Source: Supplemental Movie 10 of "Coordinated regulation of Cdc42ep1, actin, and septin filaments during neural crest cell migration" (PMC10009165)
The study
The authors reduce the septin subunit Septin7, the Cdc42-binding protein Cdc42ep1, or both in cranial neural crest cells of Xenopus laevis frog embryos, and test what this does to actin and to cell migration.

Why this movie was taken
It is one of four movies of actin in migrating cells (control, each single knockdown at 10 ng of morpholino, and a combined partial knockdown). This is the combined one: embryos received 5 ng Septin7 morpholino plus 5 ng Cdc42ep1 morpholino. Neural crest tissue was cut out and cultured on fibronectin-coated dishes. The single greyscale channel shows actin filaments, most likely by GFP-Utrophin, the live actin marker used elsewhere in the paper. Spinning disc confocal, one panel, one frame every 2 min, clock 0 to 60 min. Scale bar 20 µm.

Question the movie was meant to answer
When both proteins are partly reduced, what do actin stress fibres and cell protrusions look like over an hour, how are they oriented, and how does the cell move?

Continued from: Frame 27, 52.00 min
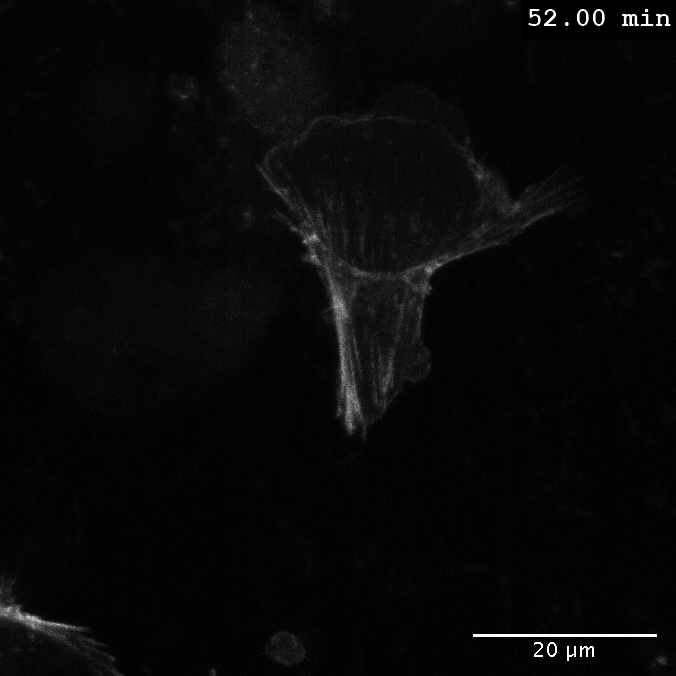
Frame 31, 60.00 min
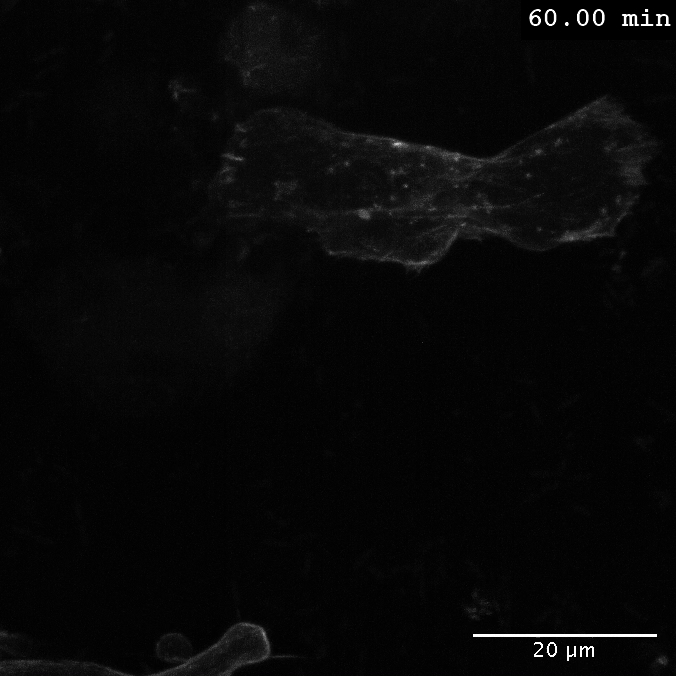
The central cell releases its tail and makes its third long axis of the hour, crosswise to the last. The flank facing the rounded neighbours ruffles out about 3–4 µm by 54 min and then holds. The opposite process narrows to spikes at 56 min, opens into a ribbed fan by 58 min and reaches roughly 8 µm farther overall. The tail tip stays put until 56 min, then withdraws about 7 µm as its thick bundle disappears, and another 10–12 µm by 60 min, leaving a low lobe. This supports the tail reading; adhesion failure under myosin pull is likely. The dish stays in focus, so the loss of the fan is real. The transverse arc straightens between the growing ends. A bright node where the tail bundle met the arc appears to jump about 7 µm with it by 58 min, and a faint fibre still carries a node at 60 min. Some of the arc was perhaps reused along the new axis, although a second node at 58 min makes the match uncertain. The cell ends two-fronted, with sparse fibres along its new axis and no lasting direction. One cell cannot tie that to the double knockdown.

A process, probably the third cell's, ruffles and then rounds to a smooth tip. The sac shifts about 12 µm as it arrives, so it may be tethered after all.

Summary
Neural crest cells move by coupling actin-driven protrusion to adhesion, stress-fibre tension and rear release. Here the central cell repeats that cycle while re-choosing its axis. It starts with several anchored corners (0 min) and drops one by 12–14 min, leaving a stress-fibre fan from a tapered end. The fan lasts to 34 min while protrusions shift between the far corners. From 32 min a lower process grows crosswise, and by 40 min the tapered end has snapped in by about 15 µm, probably by myosin-driven recoil. The lower process becomes a tail, with new parallel fibres by 52 min, while probable blebs swell at the opposite edge (36–42 and 48–52 min). The tail releases between 56 and 60 min, leaving a cell with two opposed ends. Despite the turns, the cell's centre ends roughly 25 µm away, after a path of nearly 50 µm; over a quarter of the net shift comes with the last release. The third cell reverses repeatedly, though it holds one direction from 28 to 34 min. Adhesions, myosin and Rac are inferred, not imaged.

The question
The movie answers partly. Stress fibres form and align: several sets at 0 min, then a fan within about 16° of the long axis from 12 to 30 min, and a rebuilt fan by 52 min. That fan lies almost crosswise to the axis that forms at 54–56 min, and only sparse, faint fibres follow the new axis at 60 min. The dish leaves focus from 36 min and is back by about 44 min, so fibre loss at 36 min cannot be judged. Loss at 60 min is in focus and the cell interior has not dimmed, so bleaching does not explain it. Protrusions are vigorous but short-lived, and the cell shows no lasting front. In the control movie, the followed cell keeps one main axis, dense parallel fibres and a tail for about 48 min; it shifts a similar distance more directly, though it is partly out of view. The cell given 10 ng Septin7 morpholino is rounder, with shorter-range fibre order, and the 10 ng Cdc42ep1 cell is rounded, with actin clumps and few bundles. The cell here keeps straighter, longer bundles than either but turns more than the control. One cell per condition and unequal doses cannot show whether the two proteins act together.

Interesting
1. Bundles and anchors fail together (10–12 and 56–60 min; third cell, 18–20 min). Bundles may carry the load that breaks adhesions, or adhesion loss may dissolve them. Destroying adhesions in Xenopus neural crest protrusions causes recoil (PMC5988567), so these adhesions hold tension, but the order here is unresolved. Cut bundles by laser while imaging paxillin and myosin.

2. Smooth, actin-poor domes swell beyond the actin rim (briefly at 26 min, then 36–42 and 48–52 min). They are about as bright inside as the body, so they are probably blebs. Similar domes appear in both single-knockdown cells but in none of 20 control frames examined. Septins are linked to cortical rigidity and membrane retraction in amoeboid migration (PMC9982393), and zebrafish mesendoderm cells bleb more while changing direction (PMC5010735). A weaker cortex could therefore favour both blebs and turning. The domes are clear, the cause is not. Count blebs per cell in every group with membrane and cortex labels.

3. A bright node appears to stay with the arc between body and tail as it straightens into the next axis (52–60 min). The cell may reuse old contractile actin when it turns, rather than building afresh. Confidence is low, because frames are 2 min apart and two nodes are present at 58 min. Photoactivate actin in the arc and image faster, with labelled septin.

4. The third cell's retraction leaves an actin-rimmed sac (44 min), which later shifts about 12 µm as a process arrives. It could be a shed fragment or a still-tethered remnant. Use a membrane label, z-stacks and bleaching of a cytosolic dye to test continuity.

